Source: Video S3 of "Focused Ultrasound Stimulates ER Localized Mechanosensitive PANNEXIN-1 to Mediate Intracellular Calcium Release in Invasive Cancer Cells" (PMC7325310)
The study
The authors apply low-intensity focused ultrasound to cultured human cell lines, image intracellular calcium at the same time, and use inhibitors, knockdown and transfection to test which channels and calcium sources matter.

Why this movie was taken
It is the control for a peptide inhibitor of the channel PANX1. PC-3 cells, an invasive human prostate cancer line, were given a scrambled peptide (200 µM) for 20 min. They are loaded with Fluo-4 AM (grey, brighter when intracellular calcium rises). Single-panel widefield epifluorescence, 4× objective, 1 frame per second for about 240 s. A 46-MHz transducer (beam about 70 µm wide at its focus) is on from 50 to 200 s; the focus is not marked. No scale bar or printed clock.

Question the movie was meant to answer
Does calcium fluorescence change in these control cells before, during or after the ultrasound, and if so when, where in the field and with what time course?

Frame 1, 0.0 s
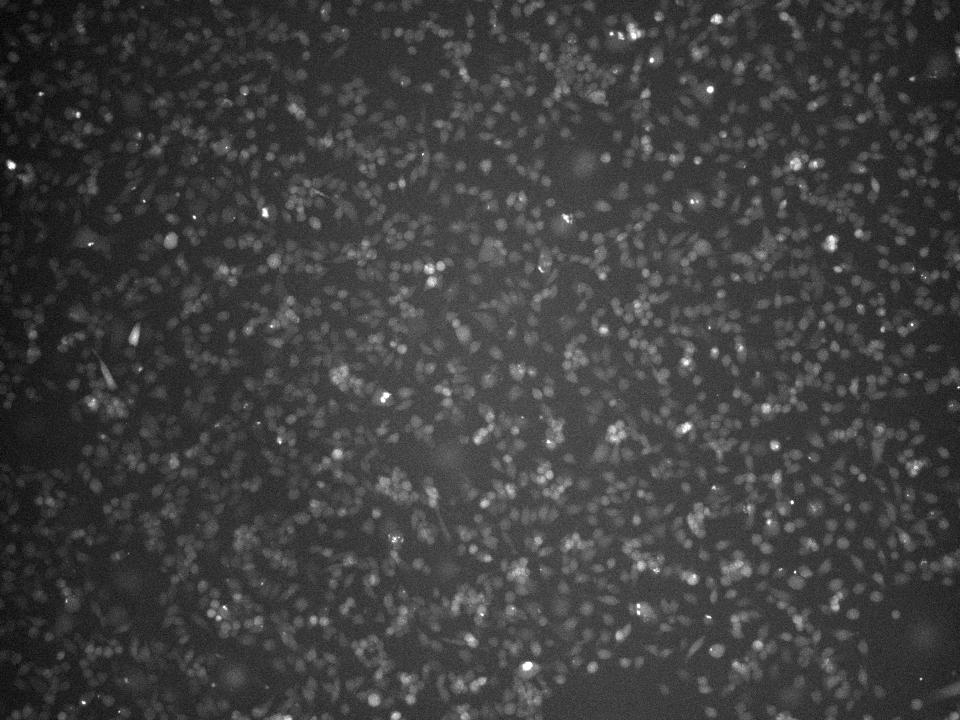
PC-3 prostate cancer cells are resting before stimulation, with their calcium pumps presumably holding cytosolic calcium low: most of the sheet shows dim, fairly even Fluo-4 fluorescence, and no region stands out as an active focus. Such cells normally keep free calcium near 100 nM by pumping it out across the plasma membrane and into the ER, so opening a channel in either membrane can raise it within seconds. PANX1 forms large-pore channels; in other cells, mechanical stress opens them at the surface, releasing ATP that can act on neighbours' purinergic receptors, and PANX1 has also been proposed to leak calcium from the ER. The scrambled peptide should leave PANX1 working, so this dish tests whether focused ultrasound evokes a calcium response in uninhibited cells, and whether it stays within the narrow beam or spreads.

The cells are dense but not fully confluent, mostly rounded or short spindles, with a few elongated ones and many small clusters. The scattered bright cells could have high calcium, but heavier dye loading, rounding, overlap or damaged membranes would look the same, since Fluo-4 is not ratiometric. One frame cannot show spontaneous activity; the 50 s before ultrasound provide that baseline.

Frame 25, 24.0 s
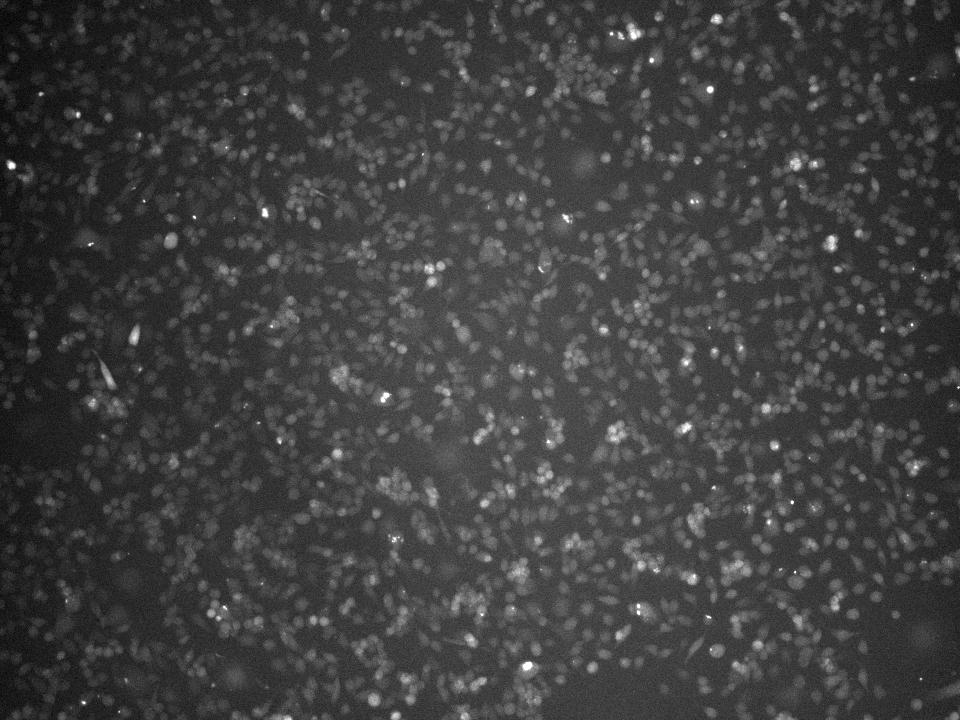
The PC-3 sheet stays at rest through this part of the baseline, with calcium entry and removal apparently in balance. Nearly all cells hold the same dim Fluo-4 level, and no wave or group response appears, as expected with the ultrasound still off.

A few single cells do fluctuate. One rounded cell below the centre of the field is already rising at 0 s, peaks at 6–7 s and is back near its resting level by about 18 s, while its neighbours stay dim. A cell at the upper right brightens separately from about 13 s and is still raised at 24 s. Such rises and falls fit spontaneous calcium transients, perhaps ER release through IP3 receptors followed by pumping, though the source cannot be read from Fluo-4. Their failure to spread suggests that any ATP released was too little to recruit neighbours.

Most of the brightest cells and specks stay bright throughout, which favours heavy dye loading, overlap or damage over brief signalling; an exception is one spindle cell at the left, which brightens steadily. An ultrasound response must therefore exceed this sparse, unsynchronised background activity.

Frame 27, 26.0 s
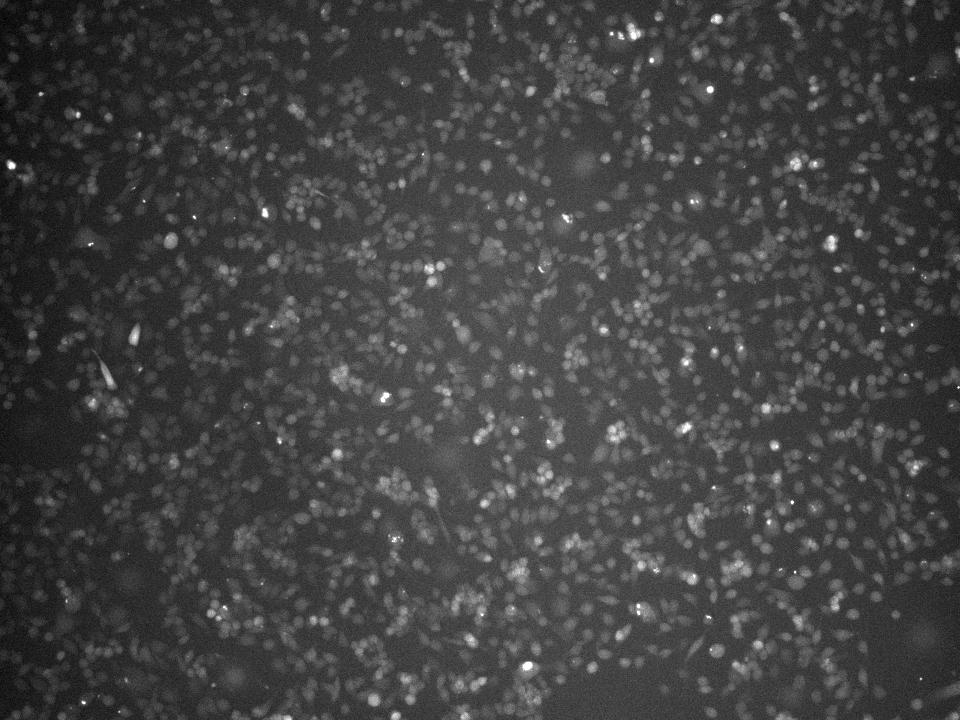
The PC-3 sheet remains at its resting calcium level, with ultrasound still off: no cell switches on between 24 and 26 s, and no wave or coordinated rise begins. The whole field brightens abruptly at 25 s and has largely settled by 26 s, but the cell-free gaps brighten too, so this is optical rather than a calcium rise.

The change worth following is slow. A rounded cell just below the centre of the field, beside small clusters, creeps up by a few per cent over these seconds, and the brightening spindle cell at the left does the same. If this is calcium, the climb is too gradual for the sudden channel opening of a transient and would suggest a small shift between leak and pumping; a slow change of cell shape would look alike.

Working PANX1, expected with the scrambled peptide, is therefore not producing visible sheet-wide signalling at rest, though Fluo-4 cannot show whether the channels are closed or leaking slightly.

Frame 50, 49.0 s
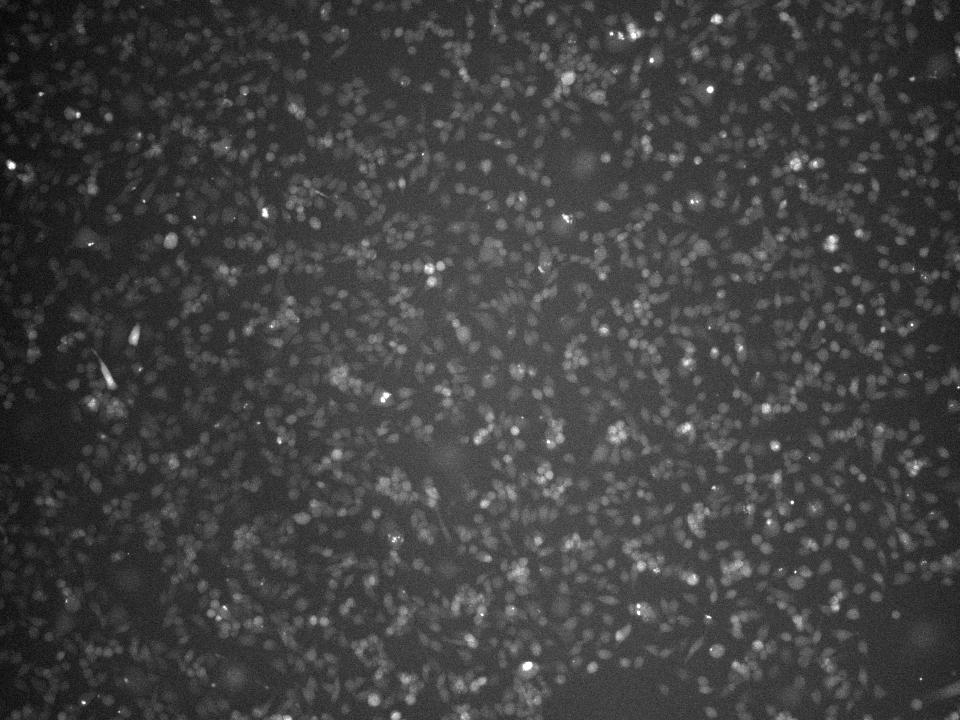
The PC-3 sheet reaches the end of its baseline still at rest: most cells keep the same low Fluo-4 level, with no wave or synchronised rise.

The clearest event is in one rounded cell of a cluster near the upper edge, just right of centre. It starts to rise at 47 s and is about four times its resting level at 49 s, while the cells touching it stay dim. Such a fast rise suggests channels opening, either ER release or entry across the plasma membrane, rather than slow dye accumulation. It begins before anything else changes, so it is probably spontaneous, like the single transient at the upper right at 38–46 s. The rounded cell below the centre and the left spindle keep climbing slowly over tens of seconds, so resting cells also drift in brightness without firing.

At 49 s several clusters begin to shift very slightly, although they had held still until then. A mechanical load therefore seems to be arriving about a second before the nominal start of ultrasound.

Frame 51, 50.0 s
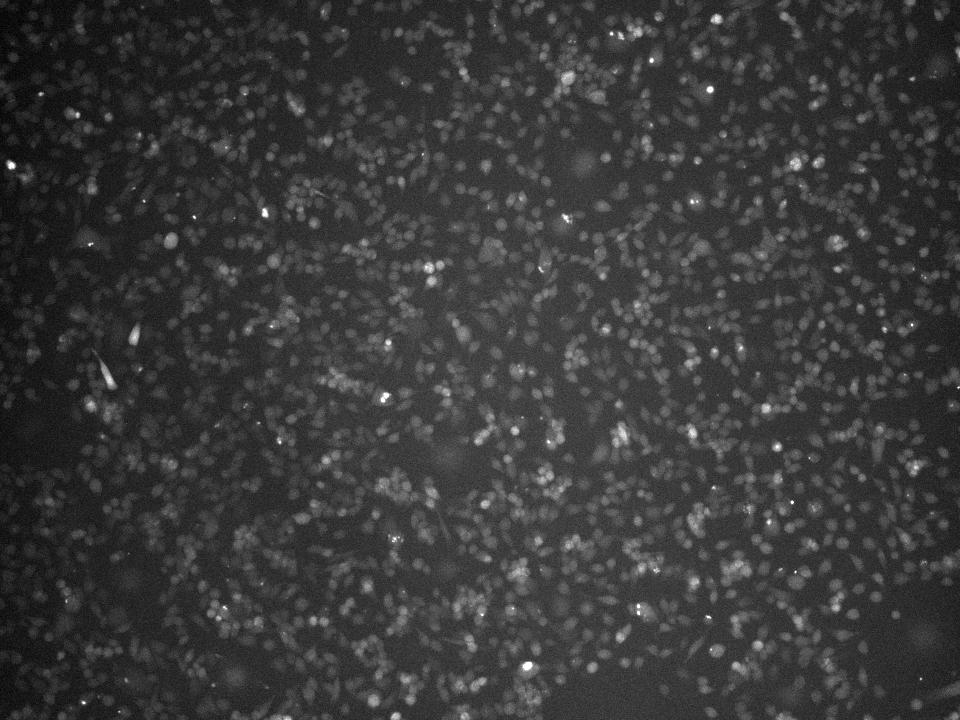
At the nominal start of ultrasound, the PC-3 cells are mechanically displaced but show no clear calcium response. The slight movement seen at 49 s becomes large at 50 s: dozens of clusters shift or change outline while most neighbours hold position. A compact rosette left of centre opens into a row, a rosette right of centre narrows, and a bright stacked cluster toward the right splays out and dims, probably because its cells no longer overlap. This selectivity argues against stage drift and suggests weakly attached or piled-up cells being pushed, probably by radiation force or fluid streaming. Because the motion builds over two successive frames, a pause in recording is not needed to explain it.

The field also dims by about a tenth, but cell-free gaps dim with the cells, so this is mostly optical. Neither a wave nor a grouped Fluo-4 rise accompanies the movement. A bright spot left of centre sits where a pair of cells has changed arrangement, so overlap could explain it as well as calcium. The upper-edge cell that fired by 49 s stays bright without recruiting its neighbours, still favouring spontaneous activity. If force does open PANX1 or other channels, detectable calcium signalling has yet to follow.

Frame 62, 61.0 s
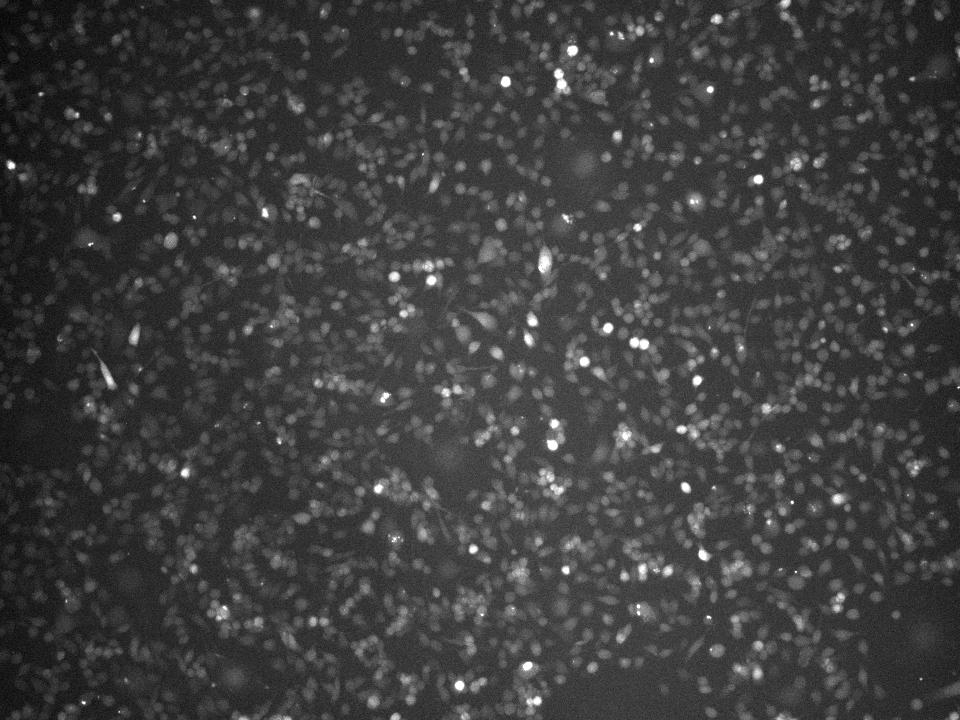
The PC-3 cells now respond to ultrasound: after a lag of about three to four seconds, more and more of them raise cytosolic calcium. A few cells near the centre are rising by 53–54 s, by 56 s several more have joined, including a touching pair just right of centre, and by 61 s dozens of responders are scattered from the upper to the lower edge, fewest at the left. The region around and just right of the centre leads, with an average rise at 58 s about four times that elsewhere. Most cells jump within two or three seconds and stay bright for several.

Responders lie many cell widths apart with quiet cells between, well beyond a 70-µm beam, so direct force on every cell is unlikely. In earlier work on PC-3 cells, focused ultrasound evoked calcium waves after 5–25 s that crossed cell-free gaps, pointing to an extracellular messenger [PMC5545605]. ATP, perhaps released through PANX1, would fit here, but Fluo-4 cannot identify the messenger or calcium source.

The upper-edge cell bright at 49–50 s faded by about 55 s, supporting spontaneous activity. The displaced clusters do not return; they deform a little further, more slowly, as expected under a sustained push.

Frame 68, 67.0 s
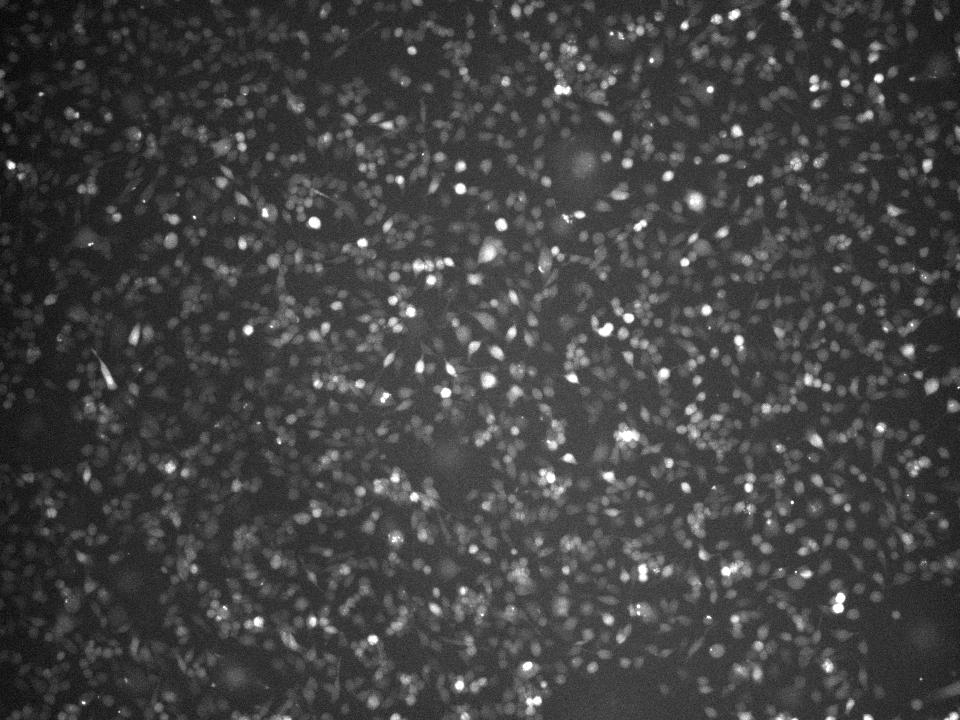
The PC-3 response is still recruiting cells, while individual calcium rises are already being reversed. From 62 to 67 s new responders switch on in nearly every part of the field, more sparsely on the left. The central region remains the strongest but its lead narrows, because the surrounding cells are now gaining faster. Many jump to bright Fluo-4 within two or three seconds, whereas a large, spread cell just above the centre climbs over several seconds.

Meanwhile the first responders recover: the touching pair right of centre dims from 63 s and a bright spindle above the centre from 62–64 s. Calcium falls with ultrasound still on, so these cells probably combine transient channel opening or ER release with pumping and receptor or channel desensitisation. A few near the lower edge stay bright, perhaps through continued entry or weaker clearance.

Patchy recruitment without a clean front remains compatible with a diffusing messenger acting on unequally sensitive cells, but different response delays could produce the same pattern, and new responders are no longer confined to a zone near the first ones.

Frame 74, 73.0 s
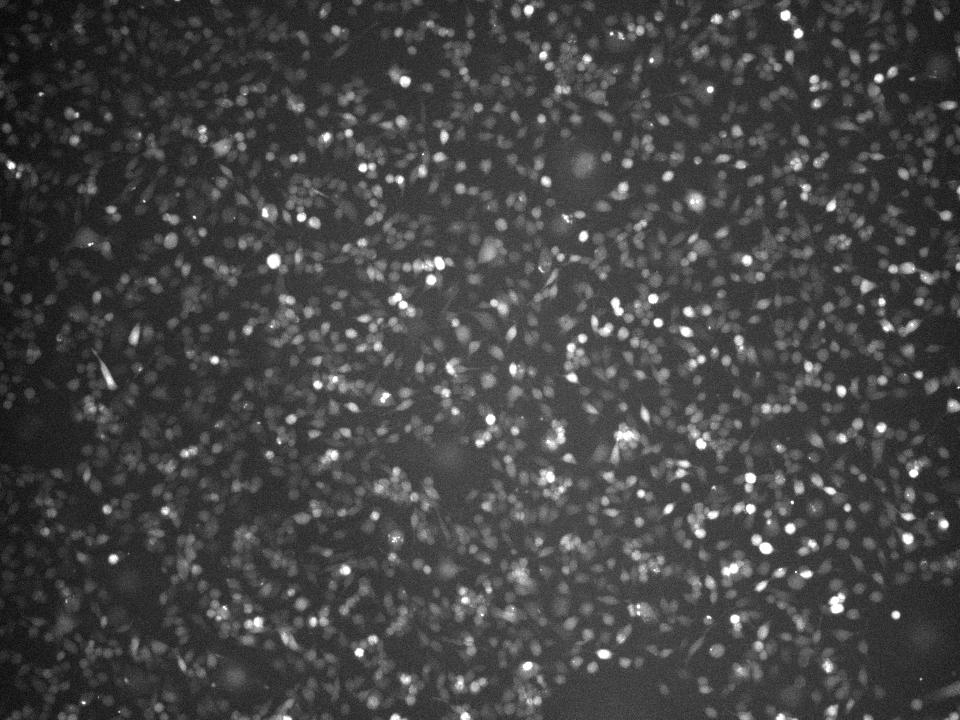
The PC-3 response keeps growing across the whole sheet, and its centre has not recovered. Between 67 and 73 s the average rise in the central region still increases by about a tenth, while zones farther out gain a quarter to two-fifths, so the periphery is catching up rather than taking over. Several early central cells, including spindle and spread ones, have dimmed, but others nearby have replaced them. At the lower right one large rounded cell switches on at 70–71 s and a second beside it at 73–74 s; an upper-left cell rises at about 71 s. The left edge gains only a few responders.

Single transients commonly last around ten seconds, with a fast rise and a slower fall, which suggests a burst of release or entry overtaken by pumping. In the ring of cells right of centre, some brighten as the early pair recovers, so neighbours fire at different times rather than together.

Early central onset followed by rapid recruitment elsewhere fits a messenger such as ATP reaching cells of different sensitivity. The lag between centre and edge is short compared with the scatter among neighbours, so a spreading front cannot be followed here, and this movie cannot show whether PANX1 releases the messenger.

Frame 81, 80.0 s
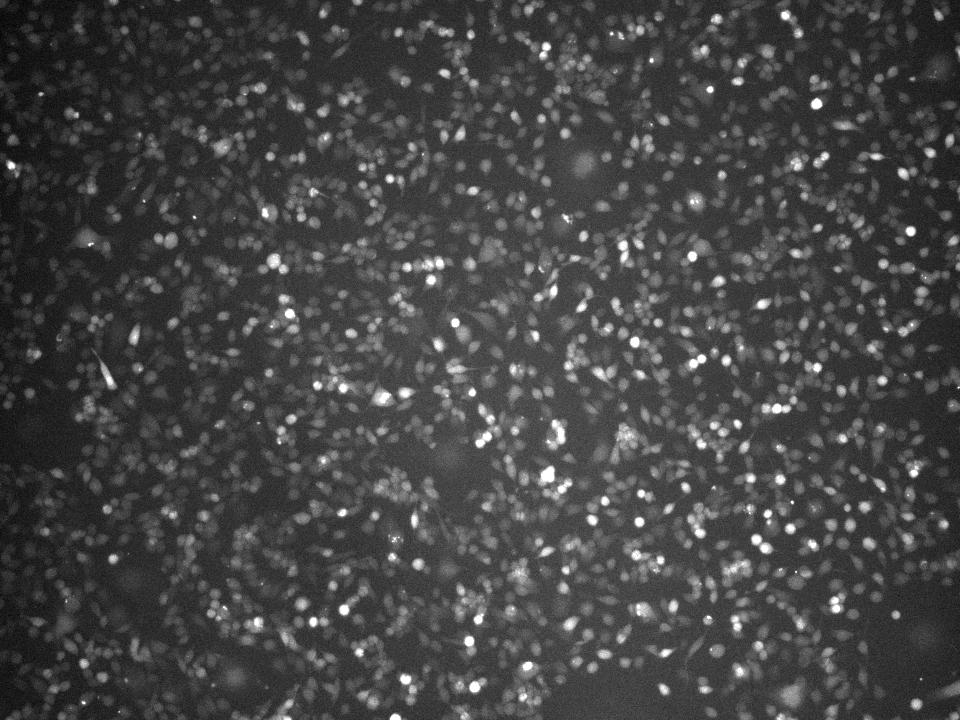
The PC-3 response is near its maximum, as a shifting mosaic in which about as many cells switch on as clear their calcium. The average Fluo-4 rise grows only slightly from 73 to 80 s, although many new transients start each second. The two large rounded cells at the lower right remain bright through 79 s; the first is only starting to fade at 80 s, so its transient lasts about 12 s. Two cells farther up on the right rise at 75–77 s and are fading slowly at 80 s, and a pair right of centre stays bright from 74 s. Bright phases near ten seconds fit channel opening or ER release overtaken by pumping.

New responders appear along the lower edge and at the upper right, but also within the still active centre, where a spread cell brightens by 76–78 s. Late central cells show that the response is not a single outward sweep: a diffusing messenger such as ATP still fits, but cells differ in threshold and delay. A ring cell right of centre that fired at 58 s has fired again at 78 s, so some cells are already repeating.

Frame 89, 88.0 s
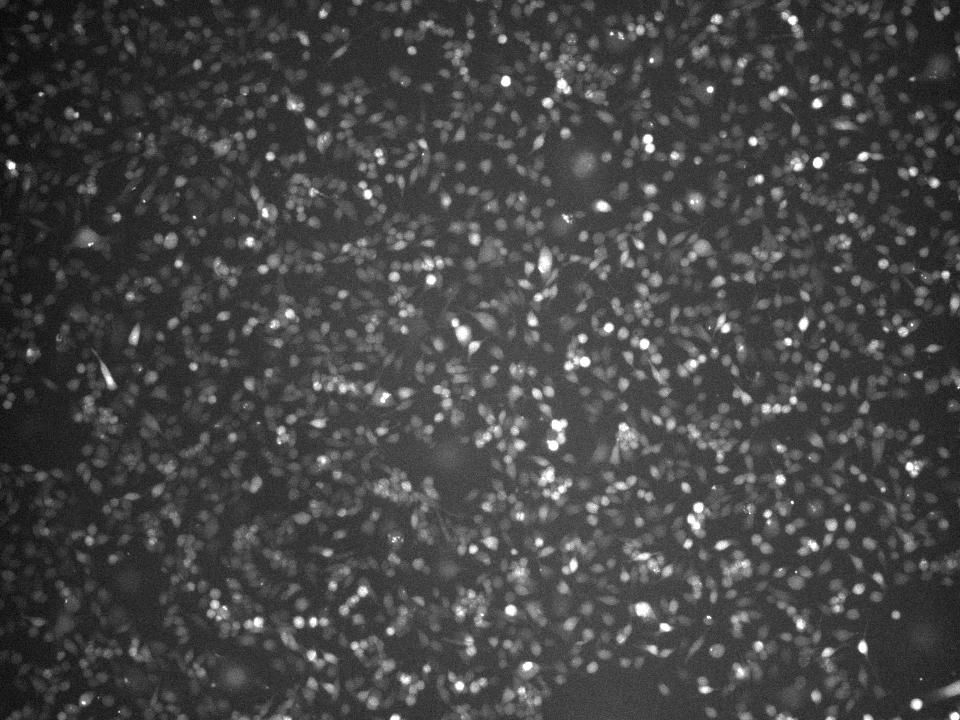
The PC-3 response holds a plateau under ultrasound: recovery and recruitment balance, so the average Fluo-4 rise hardly changes from 80 to 88 s. The two large rounded cells at the lower right are only about half recovered by 84 s and near rest by 88 s, and the pair right of centre fades from about 84 s. These rises were long but transient, consistent with pumping overtaking release or entry.

New rises continue in the middle and above it. A large cell near the centre climbs gradually from about 82 to 88 s, whereas a big spindle cell above and right of it jumps between 85 and 88 s; such different slopes probably reflect different release, entry or clearance rates. That spindle had already fired at 58–64 s, and two ring cells that fired at about 57 s fire again at 86–88 s. Repeat firing is therefore clear: these cells have refilled their stores or regained entry within about 30 s, and their receptors have not been silenced. A single passing wave would not explain this; a messenger that stays present, or a force that keeps acting, would.

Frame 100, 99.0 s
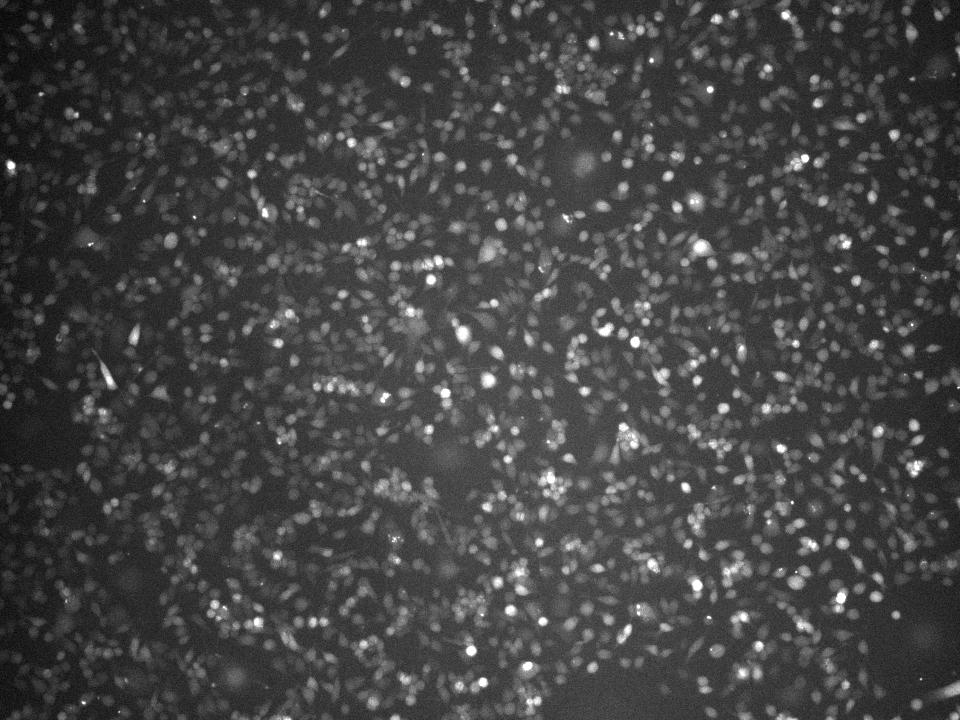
Calcium clearance now outpaces new activation in the PC-3 sheet, although ultrasound continues. The average Fluo-4 rise drops by nearly a fifth between 88 and 99 s as new transients become less frequent, but many cells still sit above rest. The big spindle cell seen firing at 88 s is at about half height by 94 s and near rest by 97–98 s. Since such transients last about as long as before, the decline reflects fewer firings rather than faster pumping. Receptors or channels could be desensitising, releasable stores running down or the messenger being degraded; Fluo-4 cannot separate these.

The response persists as scattered single-cell events. A large rounded cell above and right of centre climbs to bright by 94 s and stays high, and another near the centre switches on by 99 s. The large central cell that climbed at 82–88 s remains bright, probably through continued entry or slow clearance.

In the ring right of centre, the cell that peaked at 58 and 78 s peaks again at 98 s. Its even 20-s spacing makes this a calcium oscillation rather than chance re-firing. No outward front accompanies these late events, favouring cell-by-cell excitability under a continuing stimulus.

